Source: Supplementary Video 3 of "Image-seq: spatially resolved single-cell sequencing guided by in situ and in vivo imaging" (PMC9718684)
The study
The authors build a multiphoton microscope with a second, ablating laser path. The laser opens a small channel in bone, and a micropipette on a micromanipulator is brought through it to chosen bone marrow cells, which are to be collected for single-cell RNA sequencing.

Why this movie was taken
It documents the collection step in the tibia. According to the methods, tibiae were dissected from perfused mice, thinned to about 50 µm of bone and mounted on a slide for in situ imaging. The mouse expresses GFP under the β-actin promoter, so bone marrow cells are green; gray is second-harmonic generation (SHG) from bone collagen. Before recording, the micropipette was inserted through the opening and placed next to the target cells; suction is applied with an air syringe. A drawn white outline and arrowhead mark the pipette. The caption says the pipette is red (fluorescent coating), but the on-screen labels list only GFP and SHG. Single view; scale bar 50 µm. No clock is printed and the frame interval is not stated.

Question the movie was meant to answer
What happens to the marrow cells near the pipette tip, and to the surrounding tissue, when suction is applied?

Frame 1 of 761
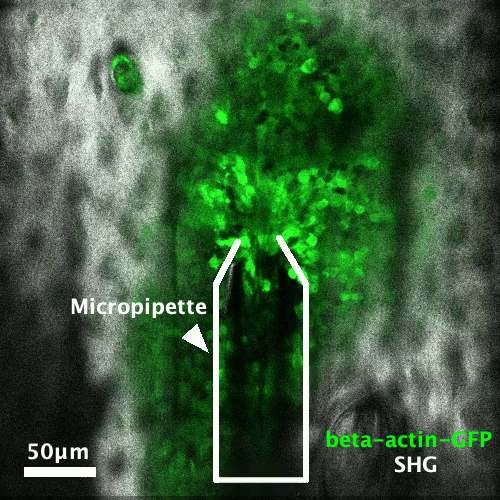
The system is a pocket of tibial marrow enclosed by bone, whose collagen gives the SHG signal. Dark gaps in that matrix are probably osteocyte lacunae, and the larger oval with a GFP-positive rim may be a small vascular canal. Marrow normally packs maturing blood cells between thin-walled sinusoids and a stromal mesh, where adhesion molecules such as VCAM-1 and a soft matrix hold them in their niches. Because the β-actin promoter is active in most cell types, GFP shows where cells are but not their lineage. The bone is excised and perfused, so blood pressure and flow no longer act on the tissue. Suction will therefore test how firmly cells are held by their neighbours, and how far the pull spreads.

At present, round GFP-positive cells about 8–10 µm across crowd the pipette mouth, which is roughly 28 µm wide and could admit two or three abreast. Farther out the marrow signal is dimmer and more diffuse, with a few distinct cells. Some cells already lie within the outlined tip, and streaks of GFP converge on the opening, so the tissue is probably already strained. Insertion could have caused this, or early suction; one frame cannot separate them. Most of the shaft remains dark, with little sign of collected cells.

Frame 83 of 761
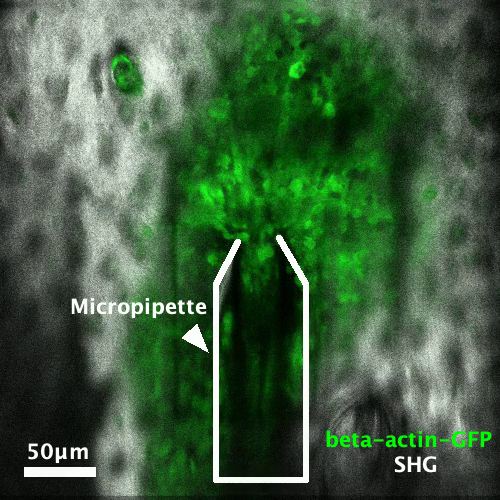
Suction is now drawing the marrow toward the pipette as a connected, deformable tissue, which favours active pull over insertion strain alone. Cells left of the axis slide inward and downward toward the mouth, smearing into elongated streaks, and the bright cluster there is largely dispersed by the end. Different round cells now occupy the opening. Streaks along the shaft suggest that cells are passing inside, although few can be followed individually.

The pull reaches far: a bright cell more than 100 µm ahead of the tip shifts about 8 µm, mostly sideways toward the pipette axis, and its neighbours move less. Cell contacts, stroma and fluid drag probably transmit this strain. By contrast, a cell just outside the left wall barely moves, as expected if flow enters mainly from in front. The mineralised bone and its GFP-rimmed canal stay in place.

The loss is local. GFP in the flanks stays nearly constant until the last few frames, while the strip just ahead of the rim dims by about half near frame 65 and then partly refills, so entering cells are probably replaced by neighbours. The glass edge also shifts slightly in mid-interval, so some of this change may come from pipette movement.

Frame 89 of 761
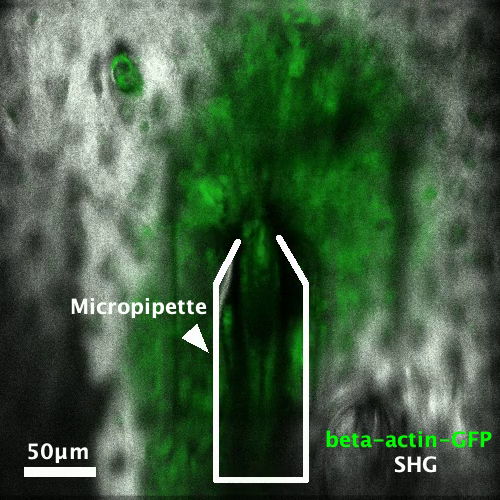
The marrow in front of the pipette abruptly backs away from it, opening a dark gap just outside the mouth. Round cells that were resolved in front of the mouth and along its right shoulder fade within a few frames, and the gap reaches roughly 25–30 µm from the rim. Far marrow shifts about 2–3 µm away from the mouth while bone stays still, opposite to what suction alone would do. The gap is therefore more likely to come from eased or reversed suction, or from a small advance of the pipette, than from cells being cleared into it. GFP-positive bodies along the shaft shift about 1–2 µm the same way, which fits either cause.

GFP-positive material remains as a narrow, streaked column in the mouth, probably cells and stroma that had already been drawn in together.

Most marrow loses its cell outlines, and flank GFP falls by about a quarter on both sides. Each frame appears to blend about ten, so cells that move quickly smear and fade without leaving the tissue; a depth shift could add to this. Bone and its canal stay sharp, so the marrow itself is moving. A bright patch left of the mouth persists, so the displacement is uneven. Captured cells cannot be counted here.

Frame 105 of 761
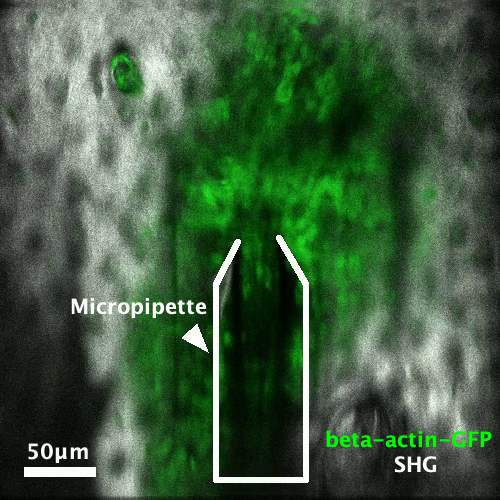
The marrow first keeps backing away from the pipette, then reverses and closes the gap. The dark zone spreads across the front of the mouth and over both shoulders, and by about frame 95 flank GFP has fallen to roughly half its earlier level. In the last few frames, GFP-positive tissue reappears as a band across the front and down the right shoulder, with a mesh-like texture of cells around dark spaces, and flank GFP regains more than nine-tenths of its level. A darker channel persists on the axis just outside the rim.

The closing is an inward movement: far marrow stops retreating and starts to shift back toward the mouth, and GFP-positive bodies along the shaft follow by about 1.5 µm, while bone and its canal stay fixed. This suggests that suction resumed, or that the pipette moved back and the marrow followed it. Farther ahead, an elongated GFP-positive structure also sharpens as the fastest motion ends. Fresh marrow from the sides or depth could also fill part of the gap, since the fast phase blurs too much for most cells to be matched. The quick return shows that most of the missing tissue had been displaced or blurred, not removed.

Small GFP-positive streaks remain inside the mouth, while those deeper in the shaft fade, so some material has probably moved on or left focus.

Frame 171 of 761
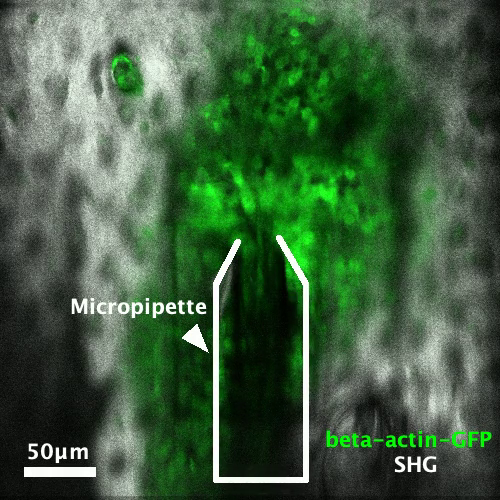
The marrow now creeps toward the pipette and feeds it along a narrow axis. Cells far ahead are resolved again as separate round bodies. Near the axis, GFP-positive cells stretch and drift toward the mouth before becoming untraceable; one ring-like cell covers about 15–17 µm within some 30 frames. A far cluster to the right of the axis creeps about 5–8 µm the same way. The flanks also give: right-flank cells move about 5–6 µm toward the mouth and axis, and the left cluster moves about 2 µm inward. The pull is therefore strongest on the axis but not confined to it. GFP-positive bodies along the shaft shift about 4–5 µm toward its base, so a slow pull-back of the pipette may carry some of this marrow along.

At the mouth, a dark gap reopens mid-interval and strands fan into it, with bright streaks inside the tip, probably cells in transit. The gap then narrows as tissue presses inward; one elongated strand slides roughly 10 µm toward the rim, and the streaks inside dim. This fits repeated yield and refill: cells detach, then tethered neighbours are drawn in, perhaps partly obstructing entry. Uneven suction could do the same.

Small dark spaces among the right-flank cells may be fluid or GFP-negative cells; erythrocytes often lack GFP in such mice.

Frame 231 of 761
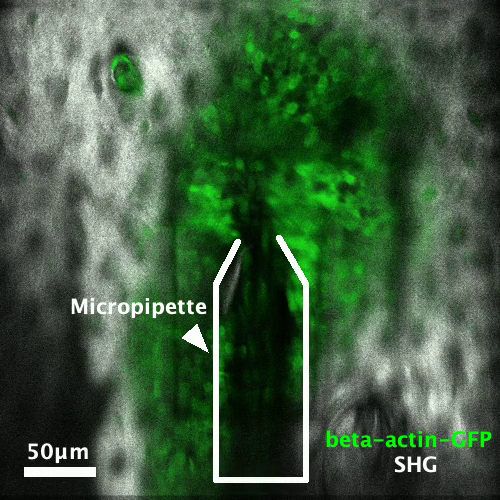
The marrow goes through another slow refill, then parts along the axis. The elongated strand left of the axis breaks up or enters early on. Neighbouring GFP-positive tissue then closes over the front, with strands fanning into the mouth and streaks inside the tip, probably cells in transit. This bridge persists for most of the interval, while cells far ahead creep only about 3–5 µm toward the mouth.

Late on, the bridge gives way: a dark channel roughly 20 µm wide opens along the axis, reaching about 35–40 µm ahead, and the streaks just inside the mouth fade. The two flanks move apart as it opens, each by about 1.5 µm, while the marrow also shifts about 2 µm toward the pipette. Converging tissue that springs sideways like this has probably been released, so an easing of suction explains the channel at least as well as failing adhesions. The glass edge slides inward by about 3 µm at the same time and bodies along the shaft shift toward its base, so the pipette probably also drew back and left part of the space.

Slight blurring of the surrounding marrow, with bone unchanged, suggests some tissue also shifted in depth, so the channel is not proof that the missing cells were collected.

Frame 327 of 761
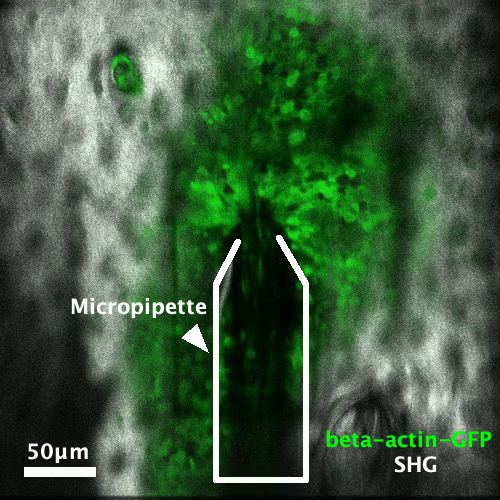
The marrow alternates between two states: flanks drawn together over the mouth, and flanks parted around an open channel. The channel first keeps widening until about frame 240, with cells along its walls turning crisp. Flank tissue then leans inward with fine strands converging on the mouth, and GFP streaks run inside the tip. The axial channel reopens near frame 280, and one, then two, round GFP-positive cells sit compact at the rim. Cells in fast flow should look smeared, so these are probably detached cells in a lull. Later the strands and streaks return, and the two cells are no longer at the mouth, probably aspirated.

Each time the channel opens, the flanks spread by several micrometres, the glass edge moves inward, and its rim shows a few micrometres behind the outlined tip. Suction is therefore probably not the only thing changing: small backward movements of the pipette may help to open the space.

By the end, tissue has closed the far part of the channel but left a cap about 20–25 µm deep at the mouth, crossed by a thin strand, perhaps stretched stroma or a cell. The right flank finishes about 6–7 µm farther from the pipette than it started, the left cluster moves less, and bodies along the shaft shift outward too. This cap could owe as much to marrow being pushed or released forward as to removal. Bone is unchanged.

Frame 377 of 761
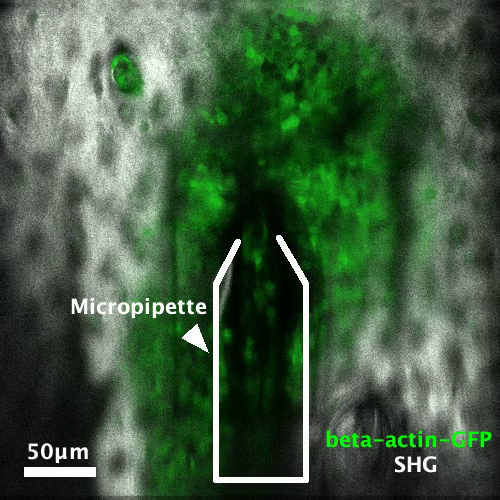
The marrow first thins slowly around the mouth, then backs away abruptly. For most of the interval, tissue at the edge of the cap is not replaced: the cap deepens from about 21 to 37 µm left of the axis and from about 18 to 24 µm on the right, with a ragged border. Some cells are probably lost, but the right flank also retreats about 2–3 µm, so part of this is displacement. The thin strand persists for many frames before it stops clearly reaching the cap's roof, which favours an anchored, stretched element over a passing cell. Meanwhile, the large bright cell farther ahead drifts about 5 µm sideways.

Then, within a few frames, the right flank loses its cell outlines, and the dark zone spreads over that shoulder to about twice the width of the mouth. The same bright cell, if correctly matched, jumps about 8–9 µm away from the mouth, and the far marrow and right flank move the same way. The whole forward marrow is therefore pushed or released outward, mostly by motion rather than removal. Bodies along the shaft shift about 2–3 µm in the same direction, so the pipette may have advanced, or pressure may have reversed briefly.

Rounder GFP-positive bodies appear inside the tip, probably a slower batch of captured cells, but backflow is possible. The left cluster largely holds and bone stays put, so the disturbance is uneven and confined to soft marrow.

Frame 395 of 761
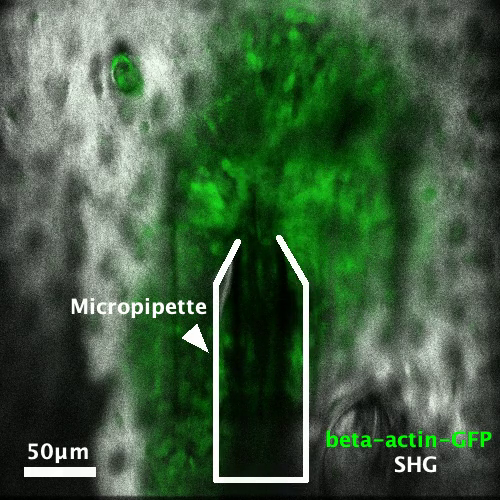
The marrow goes from a lull to a renewed inward movement. At first the cavity stays open, and cells on its right flank become crisply resolved again, including a thin, spindle-like GFP-positive one at its edge. The bright cell far ahead holds its position, and round bodies inside the tip creep only about 4 µm deeper. That slow inward movement favours captured cells in weak flow over the backflow I considered.

Then, within a few frames, GFP-positive tissue closes over the front of the cavity, leaving a narrow axial channel. A curved strand from the left cluster bends toward the mouth, marrow ahead smears into streaks directed at the axis, and the compact bodies in the tip give way to faint streaks. The far marrow and right flank shift at least 3 µm toward the pipette, and bodies farther back along the shaft move by a similar amount. Suction probably rose, pulling the soft walls back over the mouth; a pipette drawing back with tissue attached would look much the same, and tissue from another depth could contribute. Bone is unchanged.

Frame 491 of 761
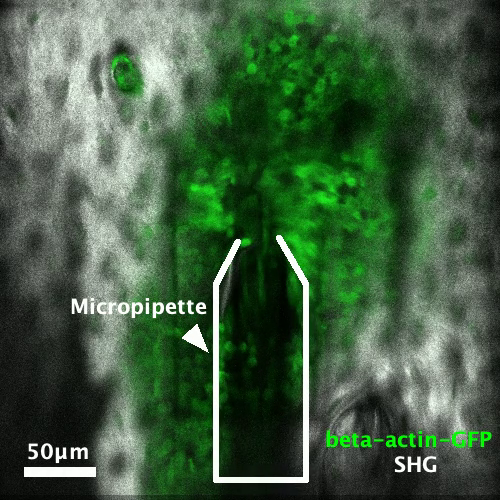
The marrow goes through three lulls separated by renewed pulls, and cells from the inner edge of the left cluster are lost from view along the way. In the first lull the flanks part by about 5 µm on the right and 2 µm on the left, and the cavity reopens: three round GFP-positive cells line its left wall as a chain about 23 µm long, with a bright oval cell at the roof. The chain suggests neighbours still adhering to one another. The glass edge slides inward with each parting, so small pipette movements probably contribute.

As the flanks close again, a smooth GFP-positive mass, roughly 21 by 26 µm, occupies this corner. An elongated bright cell lies between it and the rim. The mass fades by about frame 461, and a paler oval body of similar size then appears directly in front of the mouth and stays there. It may be the same object drawn closer, or another one. Its size and smooth outline would suit a megakaryocyte, but an aggregate or blurred cells remain possible. The dark pocket left at the end is therefore not empty. The chain's cells were probably aspirated, though they could have left the plane.

A small cell sits at the left rim for the second half of the interval while streaks continue inside the tip, so it is probably snagged on the glass or tethered. The bright cell far ahead barely moves after the first lull, so the later swings are mostly local to the flanks.

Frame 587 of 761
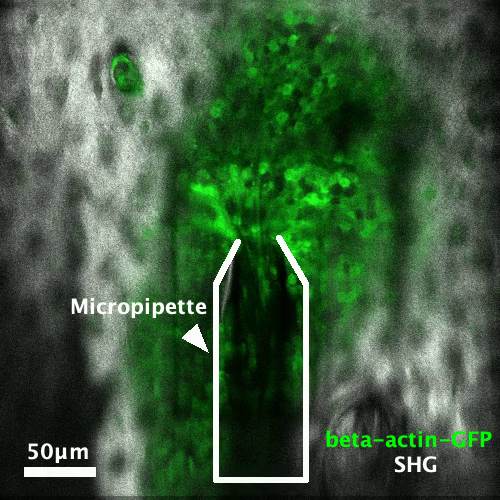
The marrow refills the dark pocket in front of the mouth and then keeps feeding the pipette slowly, so early loss from this spot is partly replaced by tethered neighbours. After one last brief parting of the flanks near frame 512, the glass stays still, so the later movement can be credited to suction with more confidence. GFP-positive cells just left of the axis then travel about 25–30 µm toward the mouth in some 45–50 frames, while far marrow moves only about 1 µm.

The left cluster leans inward until a GFP-positive band joins it to the left rim, and the small cell once stuck there is no longer visible, probably aspirated. Fine parallel strands run along the axis into the tip for most of the interval. They are only about 3–4 µm wide, narrower than the round cells, and hold their place, which favours stretched stroma or a small vessel; frame blending could still make a steady stream of stretched cells look similar.

A bright body about 8 by 15 µm at the cavity's left roof creeps roughly 5 µm toward the mouth, stretches, then loses its outline. Small round cells gather beside the axis, perhaps next in line. Streaks continue inside the tip. A round body beside the right wall lies outside the dark band of glass, so it is probably marrow along the pipette rather than a captured cell.

The right-flank cells shift only a few micrometres toward the axis, and bone is unchanged, so this pull remains local.

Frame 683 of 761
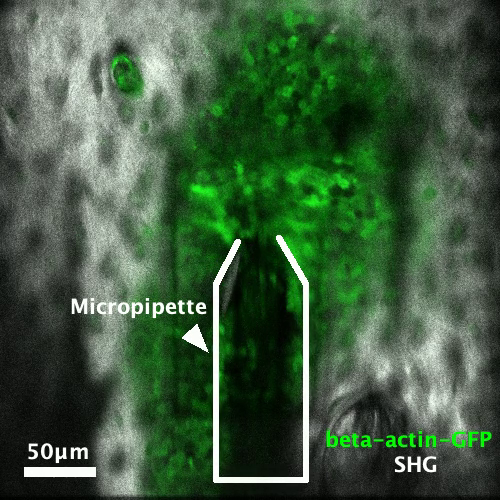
The marrow holds a slow, tethered feed for most of this interval, then is released abruptly near the end. During the slow phase the glass, far marrow and right flank move by less than about 1 µm, yet GFP-positive cells near the axis still travel roughly 20–30 µm toward the mouth over about 50 frames. Suction is therefore feeding a narrow column while its surroundings hold. A thin, straight GFP-positive strand runs along the axis and about 40 µm into the tip. It keeps its place while compact cells beside it change, which strengthens the case for anchored, stretched stroma or a small vessel over a cell stream. A thin GFP-positive band later spans the rim, probably tissue caught across the opening and slowing entry.

By the end, the strand has largely faded, a dark pocket separates the left cluster from the axis, and few bodies remain in the tip. The flanks begin to part as this happens, the left cluster by about 1 µm. Signal along the left glass wall widens and slides inward, and bodies along the shaft shift about 1 µm toward its base. Eased suction together with a small pipette pull-back fits this best, so the strand may have left the plane rather than snapped. Cells outside the tip's right wall give way to one smooth patch, probably flank marrow moving along the glass. Cells in the far marrow and right flank blur without clear net travel, and bone detail largely holds.

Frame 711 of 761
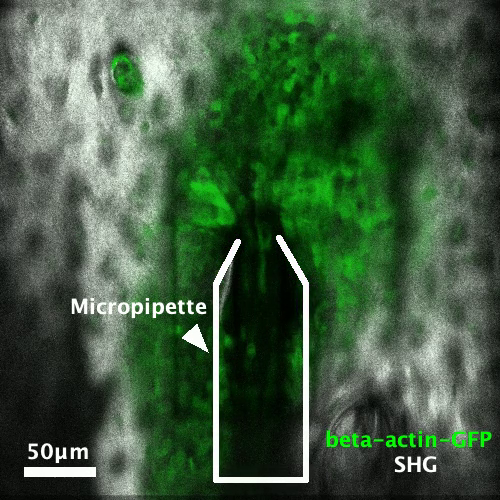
The marrow passes through a lull, a short pull and then an abrupt retreat from the pipette. Early on, the flanks finish parting, and a dark pocket ahead of the mouth resolves four or five round GFP-positive cells, apparently separate and poorly anchored. By about frame 701 the flanks close in and most of these cells are gone, while streaks run into the tip, so some were probably aspirated, although a depth shift could hide others.

A thin strand stands out again along the axis and into the tip, in much the same position as before, so it had not snapped.

Finally, a dark cap about 20–25 µm deep and wider than the mouth opens quickly. Marrow on all sides moves away from the pipette as it forms: from the lull onward the right flank shifts about 5–6 µm and the far marrow and left cluster about 4 µm, while bone stays fixed. Bodies along the shaft shift about 5 µm the same way, so the pipette probably advanced, or suction eased and briefly reversed; a stronger pull would have drawn the marrow inward. The band joining the left cluster to the rim gives way, leaving a blunt, cohesive wedge pointing toward the axis. This suggests its contact failed at the edge while cell–cell adhesion held. Far cells elongate and the right-flank spaces blur with this motion, so the cap is mainly displaced marrow rather than collected cells.

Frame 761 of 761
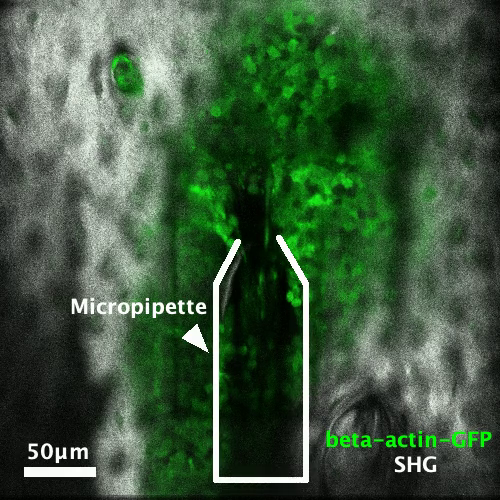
The marrow takes one more pull, then relaxes and leaves a cavity beside the mouth. The retreat first continues for a few frames. Cell outlines then blur and strands converge on a narrow axial channel, while far marrow and both flanks move about 4 µm toward the pipette, together with bodies along its shaft. The left wedge is replaced by a GFP-positive band reaching the rim, so the contact loss I inferred last time was reversible or reflected a different plane.

Then the pull eases: the flanks part by about 1.5–2 µm, far cells look round again, and a cavity about 19 µm wide and 33 µm deep stays open. Probably some cells have been removed, but the glass rim now sits slightly behind the outlined tip, so pipette pull-back and parted flanks explain part of the space. Earlier cavities of this kind refilled, so this one need not be permanent. A taut strand persists along its right edge, probably stroma or a small vessel, and faint round cells line its roof.

Two or three small bodies stay nearly still inside the tip, probably captured cells in slow flow or stuck to glass. A brighter cluster of round cells by the right wall lies outside the dark band of glass, so it is probably flank marrow. The right-flank mesh and the far marrow remain, and bone is unchanged: collection is local, although strain spreads farther.

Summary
Tibial marrow is a soft, cohesive tissue: blood cells held by neighbours, stroma and matrix inside rigid bone. Here a pipette both sucks on it and seems to shift against it, so marrow is fed inward, pushed outward and released in turn. At frame 1, GFP-positive cells crowd the mouth. By frame 83 marrow converges on the tip, and a cell over 100 µm ahead shifts about 8 µm. A dark gap opens by 89 as far marrow backs away, and largely closes by 105 as it returns. From 105 to 231 marrow creeps inward. Around 231–300, and again from 395 to 491, the flanks repeatedly part and close, while by 377 the forward marrow has jumped 8–9 µm outward. From about 520 to 675 the glass is still and cells near the axis feed steadily into the mouth. After another parting near 690 the marrow retreats by 711, returns by about 740, and at 761 leaves a cavity of about 19 by 33 µm. Bone and its canal hold their places throughout.

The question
Partly answered. Suction draws GFP-positive cells and strands toward the mouth, and some probably enter. The clearest evidence is frames 520–675: cells just left of the axis travel about 25–30 µm in some 50 frames, while far marrow moves only about 1 µm, so steady collection is local. Streaks at 83, 327 and 587 and round bodies at 377 lie inside the tip, but a bright cluster beside the right wall at 761 lies outside the glass. The abrupt gaps are weaker evidence. At 89, 377 and 711 marrow moves away from the mouth; near 239, 289, 415, 690 and 761 the flanks part while the glass edge slides inward. Bodies along the shaft move with the marrow, so small pipette movements, changes in suction, or both are likely. The cavity at 761 suggests some removal but does not prove it. The surrounding marrow strains over 100 µm away yet largely keeps its cells, and bone does not visibly change. Captured cells cannot be counted or their viability judged; suction was not recorded, one plane cannot exclude depth shifts, and each frame appears to blend about ten.

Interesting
First, marrow and pipette seem mechanically coupled: marrow ahead and bodies along the shaft shift the same way, by several micrometres, in each abrupt event. I am fairly sure of the shared motion, less sure whether the glass or reversed pressure drives it. Recording pressure and pipette position, with a no-suction movement control, would decide.

Second, a thin GFP-positive strand, about 3–4 µm wide, recurs along the axis from about frame 411 to 761, often outlasting the cells beside it. It could be stretched stroma, a small vessel, or material partly stuck to the glass. I am moderately sure it is anchored, but unsure of its identity. Endothelial and stromal reporters, imaged in depth, would test this.

Third, the right-flank GFP-positive mesh surrounds round dark spaces that return after each disturbance. They may be GFP-negative erythroid cells, adipocytes or fluid. I am fairly sure they are real structures, not of their contents. Ter119, lipid and nuclear stains would distinguish these.

